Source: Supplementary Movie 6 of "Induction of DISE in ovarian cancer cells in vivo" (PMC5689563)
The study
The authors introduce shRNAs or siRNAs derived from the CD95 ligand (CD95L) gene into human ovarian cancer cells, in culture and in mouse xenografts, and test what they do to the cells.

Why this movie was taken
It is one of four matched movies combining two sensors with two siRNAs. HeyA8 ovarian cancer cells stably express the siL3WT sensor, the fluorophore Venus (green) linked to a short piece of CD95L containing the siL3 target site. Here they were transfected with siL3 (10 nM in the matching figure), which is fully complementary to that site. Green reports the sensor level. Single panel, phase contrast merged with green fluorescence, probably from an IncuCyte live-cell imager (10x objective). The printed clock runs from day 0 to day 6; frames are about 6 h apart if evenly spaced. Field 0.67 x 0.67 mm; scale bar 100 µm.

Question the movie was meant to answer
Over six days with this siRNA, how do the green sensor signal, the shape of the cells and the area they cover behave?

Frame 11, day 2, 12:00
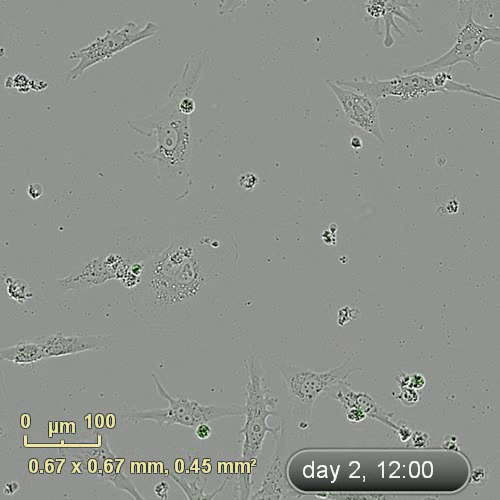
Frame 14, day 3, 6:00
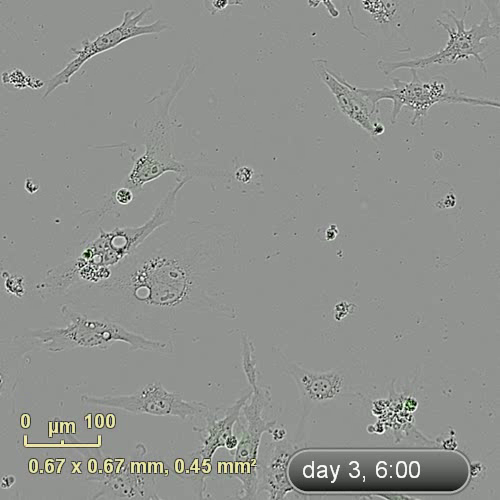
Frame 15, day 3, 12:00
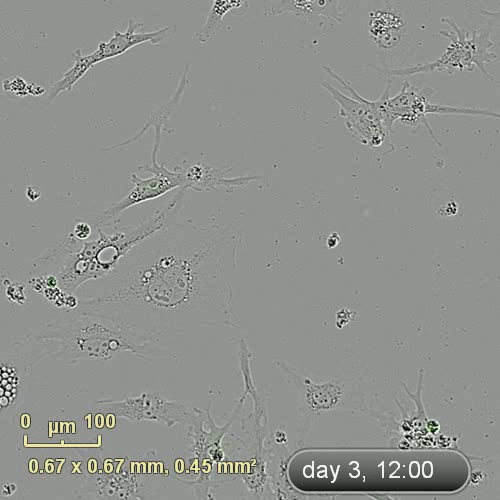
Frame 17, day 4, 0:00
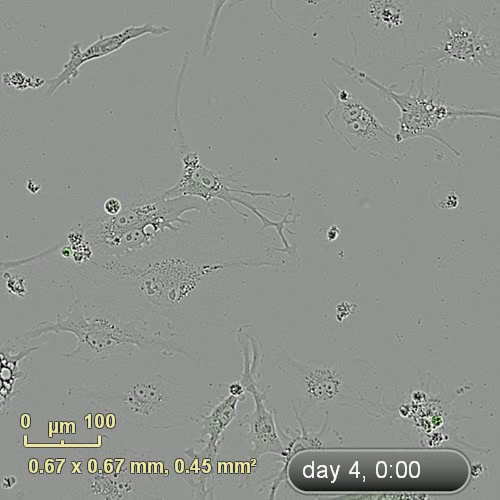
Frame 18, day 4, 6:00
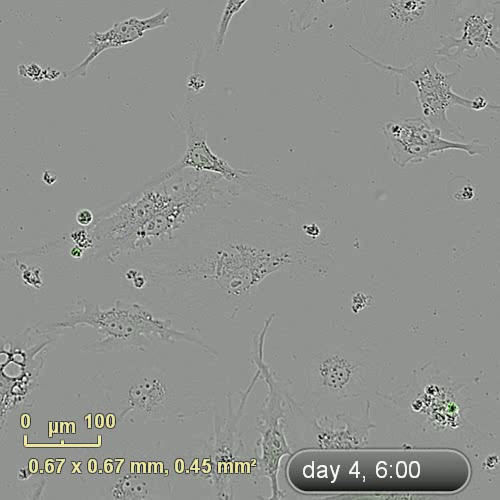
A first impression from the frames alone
Survivors become giant, apparently binucleate, migratory cells. Frames: the disc cell becomes a thin sheet about 140 µm wide, its nuclear region reaches about 55 µm and later resolves into two large nuclei or lobes that move together; the neighbour shows two nucleoli-rich nuclei with no border between them. Both keep crawling for days. Inference: the lasting outcome of siL3 in survivors may be failed cytokinesis or polyploid, senescence-like arrest rather than death alone. This matters because polyploid cancer cells can sometimes resume growth. Cell overlap or fusion are alternatives.

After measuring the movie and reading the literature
Some toxic-siRNA survivors become giant, two-nucleus cells
In one field of ovarian cancer cells given a toxic small RNA, two followed survivors (and probably a third) spread into very large cells with two nuclei that travel together; large nuclei recur in the second siL3 movie, but whether this siRNA makes two-nucleus cells more common than the control siRNA could not be tested.

The cause is untested: there is no DNA, cell-cycle, membrane or senescence label, no density-matched control and no division caught on film. What can be seen is narrower. Most cells in this siL3 movie die; of the survivors, the two cells named by the first reader are large and binucleate, and a third probably is. In the last frame that is 2 clear of roughly 10 cells whose nuclei can be judged, so this is not the general fate of survivors.

The disc cell flattens into a sheet about 100 µm wide at frame 10 and roughly 150 x 120 µm at frame 13. Two nuclei are visible at frames 10-13, press together within about 58 µm at frames 15-16, where one lobed nucleus would also fit, and are distinct at frames 24-25. Its neighbour carries two nucleoli-rich nuclei from frame 17 on, 25-43 µm apart for 42 h while the cell crawls and the pair rotates, with no border between them. Overlapping cells would be expected to part. A third cell stays round from frame 4 to 10, is spread at frame 11 and shows two nuclei at frames 16-18, but its identity is inferred and no chromosome plate was seen.

Movie 8, the other siL3 movie, repeats the enlargement and large nuclei. It does not confirm binucleation: its brightest candidate shows two nucleoli in one nucleus at frame 25. In both siL3MUT movies cells are mainly small spindles at day 2 despite free space, but isolated large cells occur. Hand-fitted nuclear areas were median 948 µm2 in the main movie and 310 in controls, with selected survivors and poor control fits.

The origin of the second nucleus is unknown. Frames are 6 h apart, nuclei are unreadable before frame 9, and the disc cell is never caught rounded. Visible neighbours persist, which weakens fusion among them only. I favour incomplete division (about 0.5) over selective survival of pre-existing binucleate cells (0.3).

The source reports green loss and lack of confluency and does not describe these cells; Fig. 3D shows the sparse field without comment. The nearest paper opened says HeyA8 cells under toxic siRNAs resemble drug-treated cells and cites senescence-like and mitotic-catastrophe work; drug-induced giant ovarian cancer cells are well known. Hadji 2014 was not read. This is a real but expected example of a known stress outcome. Membrane plus H2B imaging every 10 min with density-matched siL3MUT would decide the route.

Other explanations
1) Two overlapping mononucleate cells: against, pairs stay together through 42 h of crawling and rotation without a border; 0.07 for the main pairs, open for Movie 8 candidates.
2) Fusion: contacts at f4-f8 permit it; visible neighbours persist afterwards, but an untracked or dying partner is not excluded; 0.12.
3) Binucleate or giant cells already present that survive, or become visible as they flatten: nuclei unreadable before f9, large cells exist in control; 0.3.
4) More room to spread: raises projected nuclear and cell area. Day-2 controls with free space stay mostly spindle-shaped, but no day-6 control has matched density; 0.35 as a contributor to size, does not make two nuclei.
5) One lobed or endoreplicated nucleus in the disc cell: f14-16 fit, f13 and f24-25 do not; 0.15 for that cell.
6) Focus, display or splice artefact: the pattern lasts many frames, mean intensity is steady, only f26 is repeated; <0.03.

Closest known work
NEAREST OPENED: PMC6206098 (by keyword): HeyA8 cells under toxic siRNAs resemble cells given genotoxic drugs, for which it cites a senescence-like phenotype and mitotic catastrophe. Same cell line and death type; the passages found do not name or follow binucleate survivors. What is left as new is only the tracked example: two (probably three) binucleate siL3 survivors followed for days. 
Others opened by keyword: PMC5655136, same siRNA family, mitotic-progression genes among survival genes, no giant survivors in passages found; PMC6191286, CD95L mRNA and shL3 give similar HeyA8 morphology with videos; PMC8662895, no match; PMC11239069, docetaxel-induced giant, multinucleate, senescent-like ovarian cells, same end state with another agent. 
Listed, not opened: PMC5177773, PMC9957731, PMC9172076, PMC7212590, on polyploid giant cells by endoreplication, failed cytokinesis or fusion. Hadji 2014 was not found or read and may already describe this.

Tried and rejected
Texture coverage responds to debris and focus at f2-3, so it was not used for cell size. Nuclear ellipses in control were partly misplaced, so no statistical claim is made. Movie 8 candidates were dropped as evidence of binucleation: the bright cell shows two nucleoli in one nuclear outline at f25, and green filling one outline does not separate two nuclei from two nucleoli. A binucleate fraction against control was not obtainable. The a check script failed and was rerun as a check.

